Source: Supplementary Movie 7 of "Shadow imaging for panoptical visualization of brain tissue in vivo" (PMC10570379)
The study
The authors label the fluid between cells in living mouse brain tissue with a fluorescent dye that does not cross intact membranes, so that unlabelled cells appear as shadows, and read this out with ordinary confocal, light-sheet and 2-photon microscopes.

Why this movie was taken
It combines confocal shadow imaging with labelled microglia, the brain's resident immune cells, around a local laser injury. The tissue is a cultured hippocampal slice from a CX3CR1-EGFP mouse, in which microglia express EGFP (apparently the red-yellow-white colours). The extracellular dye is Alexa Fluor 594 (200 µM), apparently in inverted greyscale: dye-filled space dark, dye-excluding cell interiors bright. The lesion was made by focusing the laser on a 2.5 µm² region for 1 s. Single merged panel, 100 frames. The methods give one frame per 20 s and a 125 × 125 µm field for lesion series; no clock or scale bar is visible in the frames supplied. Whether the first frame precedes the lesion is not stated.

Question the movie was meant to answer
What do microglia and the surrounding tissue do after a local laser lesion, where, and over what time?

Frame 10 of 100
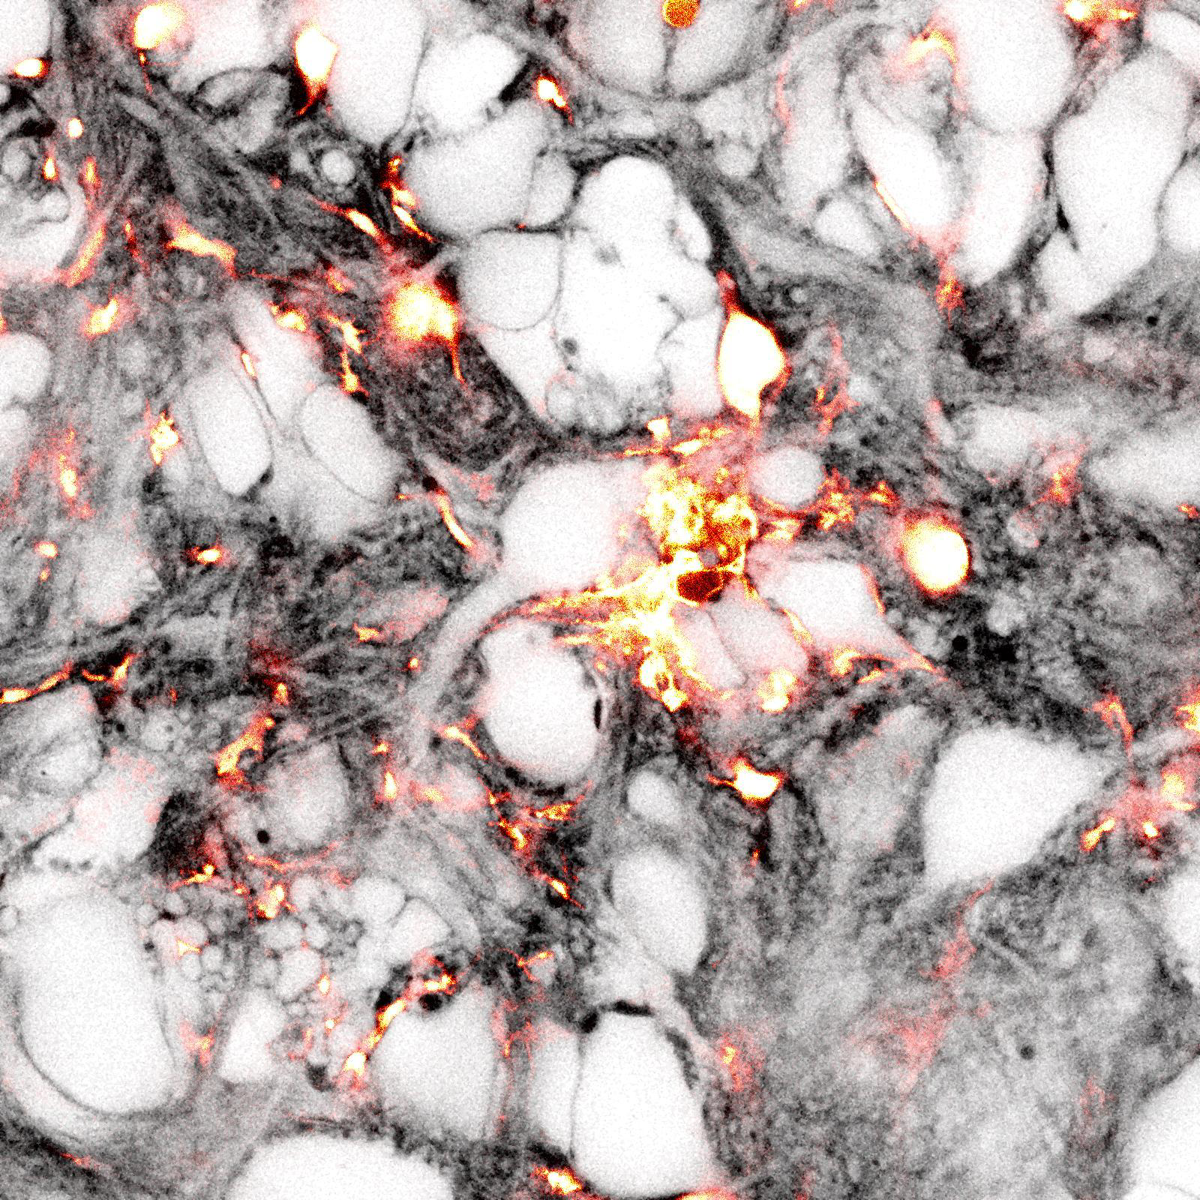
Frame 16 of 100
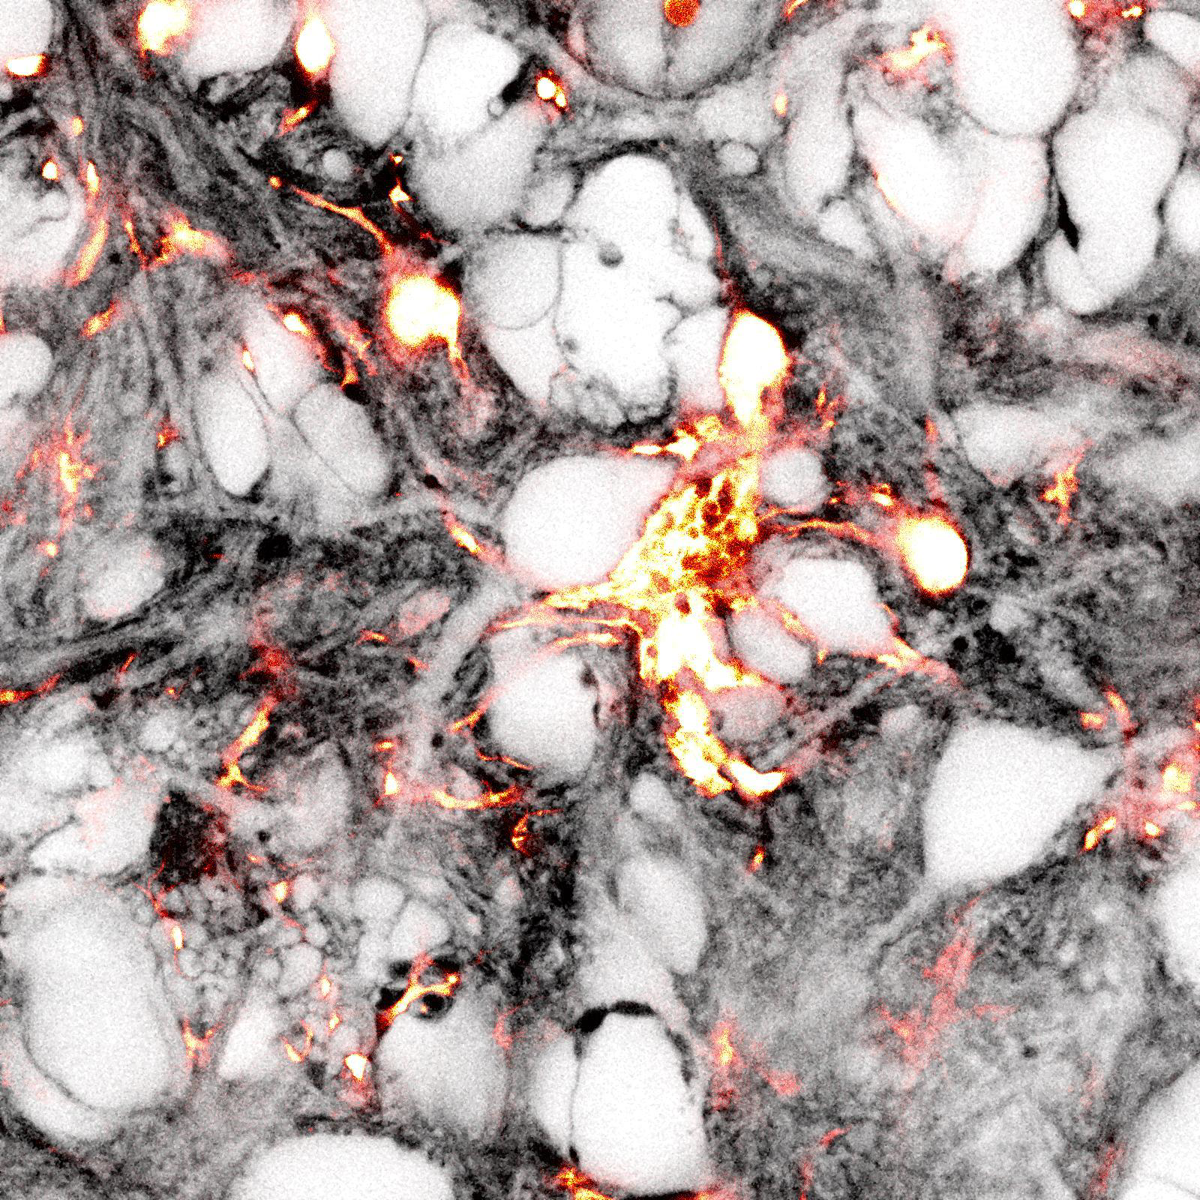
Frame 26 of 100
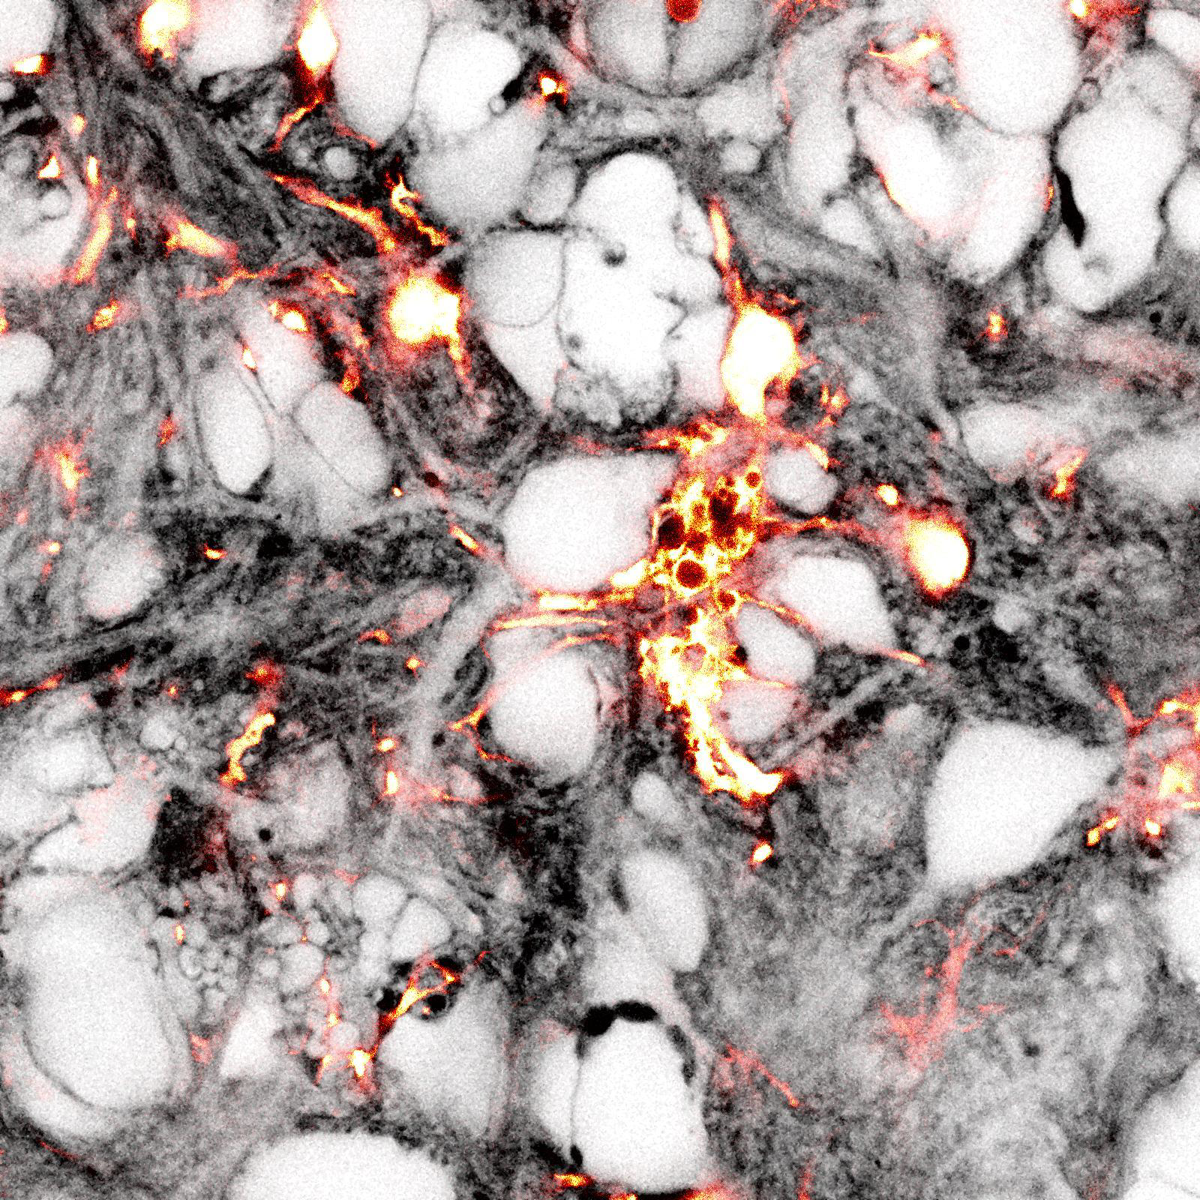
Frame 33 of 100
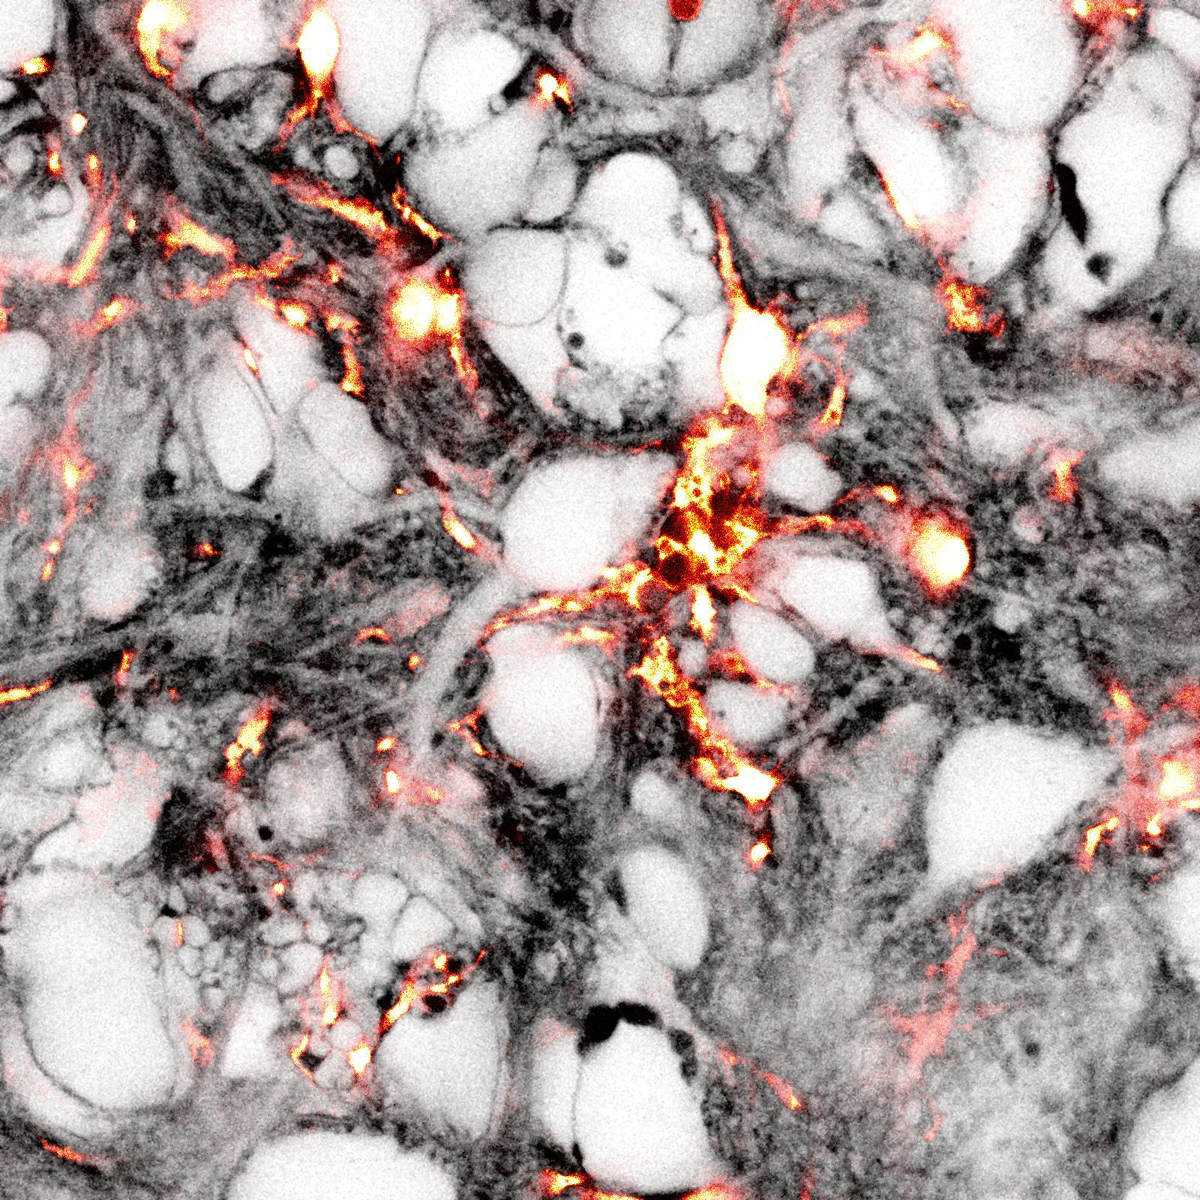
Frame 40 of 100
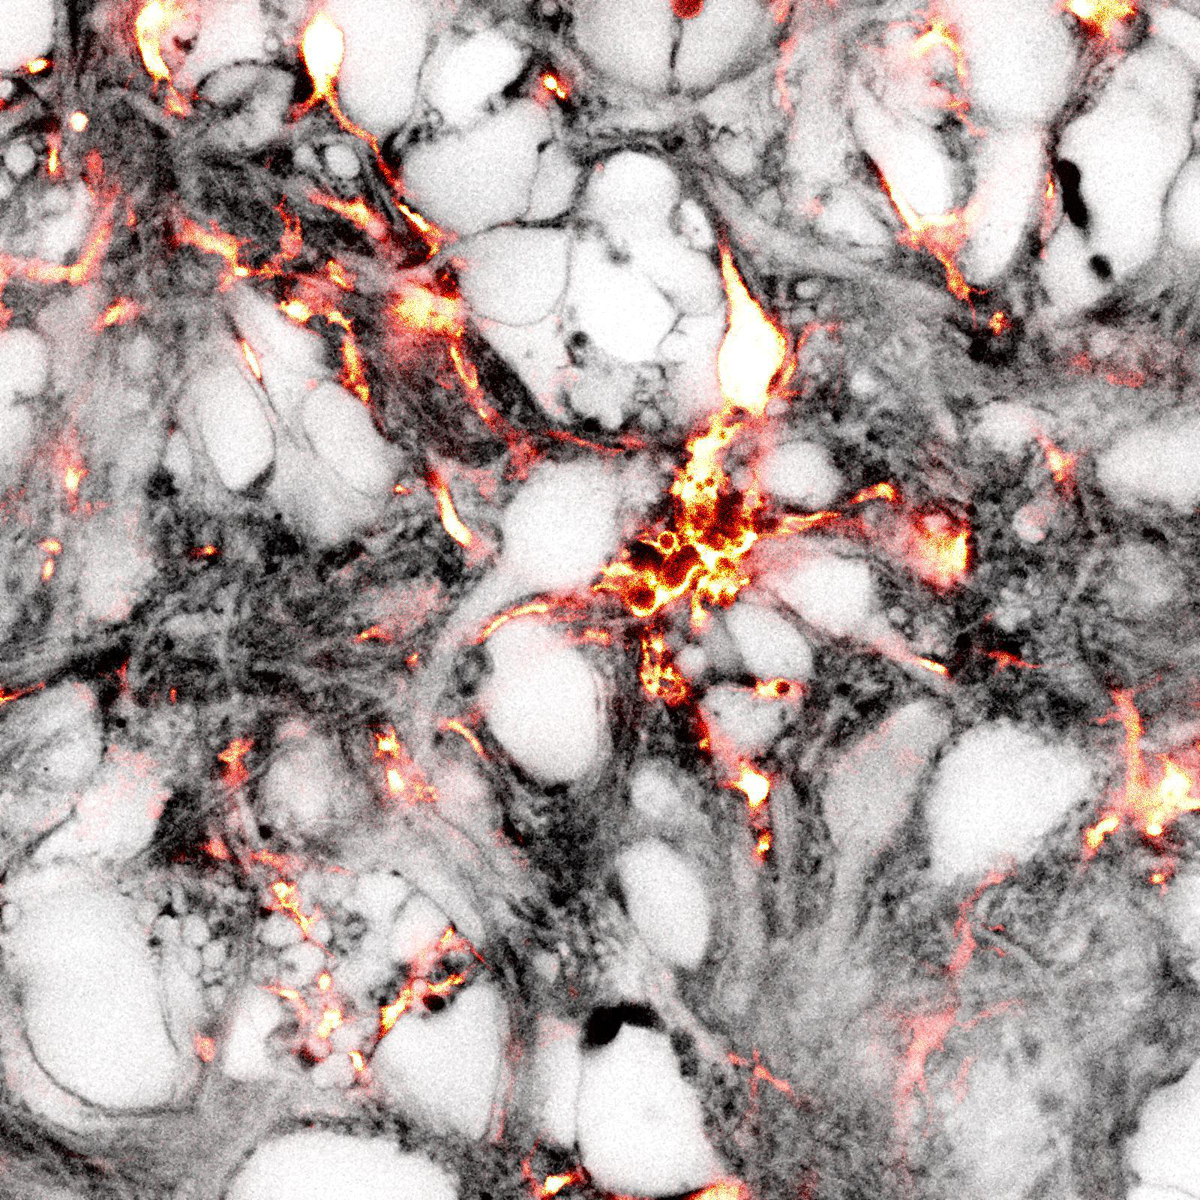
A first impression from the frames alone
An elongated cell profile is covered by microglia, replaced by EGFP, then only small bodies remain there and fail. Seen: at frames 2-10 two elongated dye-excluding profiles lie side by side below the lesion. EGFP covers them around frame 12. By frames 15-23 one profile remains, and a solid EGFP mass fills the place of the left one. When the mass thins (32-43), small grey-to-pale bodies are left in that area; two lose dye exclusion or vanish at 44-45 and 46-47, leaving a dye-rich pocket. Inference: this could be one profile dismantled stepwise, by fragmentation or by microglia squeezing it. The notes treat the bodies separately and do not connect them to the lost profile. The focus shift at 14-16 is the main confound, because the profile may only have left the plane.

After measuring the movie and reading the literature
Dye-free profile beside a laser wound is lost
In one movie of a cultured mouse brain slice, one small dye-excluding cell profile beside a laser wound narrows while microglia press over it and does not come back whole when the focus returns, and a small round body seen in its place later floods with dye within 20 seconds.

After a laser injury, microglia reach the wound within minutes. The question is whether one small dye-excluding profile beside it breaks down or only leaves the focal plane. This is 1 profile at 1 lesion in 1 plane; no z-stack, cell label, microglia-free control or second lesion film was available, so cause and repeatability are untested.

What is seen: the left profile excludes dye through frame 13. From 14 to 17 it narrows from the left as EGFP advances. EGFP then hides it. When EGFP thins, the dye-excluding share is 0.26 at frame 30, against 0.99 in the right profile. A rounded body about 3 um wide is clear in the footprint from about frame 21, and a second pale remnant is replaced by EGFP at 27-28. The round body reads 208 at frame 46 and 8 at 47; a greyer one falls from 113 to 24 at 45.

Focus steps at 14, 16 and 19 add to the apparent speed, but do not explain the loss alone. A focus index, agreeing in four separate quadrants, returns to the frame 12 plane at 40-49, and the profile is not restored. Frame 1, near the opposite plane, shows dye-excluding cell there. Between frames 3-6 and 34-36, 0 of 54 other profiles fall below half, while the left region falls to 0.31.

Measurements against the breakdown reading: a strip beside the right profile reads 193 at the matched plane, against 217 before, and follows focus (correlation -0.99), so part of the profile may survive deeper, unless it is the sloping edge of the right cell. At 41-46 the fraction test does not separate the profile (0.66) from two controls (0.49, 0.52). In frame 1 the profile may be continuous with the cell below. Two of the three large one-frame dye-filling events concern other bodies; all three lie within 8.1 um of the lesion. Such lysis is therefore a feature of the lesion zone and not evidence that bodies came from the profile. That link crosses frames hidden by EGFP; microglial cutting, squeezing or ingestion is not shown.

The source paper shows this lesion and reports lysed and blebbing tissue and its presence in phagocytic cups over 8 lesions, without following this profile. The nearest paper opened shows shrinkage, fragmentation and microglial engulfment of ablated zebrafish neurons; aborted cups are also known. What remains is a finely timed single case in an unlabelled neighbour.

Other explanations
1. Only left the focal plane (first reader's main confound). For: focus steps at 14, 16, 19; pale control profiles dim then and recover. Against: index returns and profile is not restored; frame 1; 0 of 54 controls. About 0.10 as whole explanation; focus did add to the apparent speed at 14-17.
2. Displaced or retracted, with a surviving part seen as the strip. For: strip in the footprint, parallel to the right profile, 193 against 217 at the matched plane, focus correlation -0.99; possible continuity with the lower cell in frame 1. Against: at index about 0.33 the same disc is 226 before and 138 after, and the strip is narrower; the sloping edge of the right cell would look the same. About 0.30.
3. Bodies unrelated to the profile (other neurites or blebs uncovered as EGFP withdraws). For: record blocked at 17-20; of 3 large clear one-frame dye-filling events in the film (f47, 65, 95; at least 200 px, low EGFP beforehand), 2 concern other bodies, and all 3 lie within 8.1 um of the lesion. Against: body 1 lies in the old footprint and is seen there from about f21. About 0.5 for the bodies; this does not explain the profile's loss.
4. Delayed damage by the laser with microglia as bystanders. For: the profile abuts the lesion; dye filling within 8.1 um and not farther. Against: nothing measured. It shares the probability of the best explanation and cannot be separated from microglial action.
5. Display saturation hides an intact profile. Against: from f29 EGFP is thin and the place reads largely dye-filled or grey. Below 0.05.

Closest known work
Nearest: PMC4553390 (opened): UV-ablated zebrafish spinal neurons shrink, bleb and fragment and are engulfed by microglia in about 27 min on average. Same order of events, but in the labelled, targeted cell. Left as new: one unlabelled neighbour of a lesion, dye exclusion as the readout, 20 s steps; ingestion is not shown here.
PMC10570379 (source, opened): same film; population triage of lysed and blebbing structures, no single-profile history.
PMC9674339 (opened): zebrafish microglia abort about 40% of phagocytic cups, including releases. Resembles the fading EGFP rim around body 1; here closure, release and later fate are not resolved in depth.
PMC3398896 (opened): hippocampal slice cultures; PI-positive injured neurons disappear just after being surrounded by microglia, 20 min intervals; cells already permeable.
PMC10902105 (opened, passages): shadow imaging review; does not describe this event in the passages read.
PMC4568951, PMC3481398 (abstracts only): microglial phagocytosis of living photoreceptors or viable neurons.

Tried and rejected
The first segmentation merged the two profiles and included EGFP-positive holes; replaced by hand-drawn ROIs and registered controls. First registration failed on an option; redone. Plain correlation with frame 12 decays with slow tissue change and did not isolate focus; the projection index did, and four-quadrant agreement supports it. Fraction test at 41-46 alone does not discriminate. Backward track of body 1 before f26 locked onto saturated EGFP. A whole-field search for one-frame dye filling gave 48 detections, many duplicated between two thresholds and mostly EGFP movement or the f51 focus step; only the 3 large ones with low prior EGFP and no focus step were kept. Body 2 passes only the loose threshold. No large frame-to-frame break other than the focus steps and the lesion between frames 1 and 2. My earlier statement that body 1 is visible from f18 is narrowed to about f21.

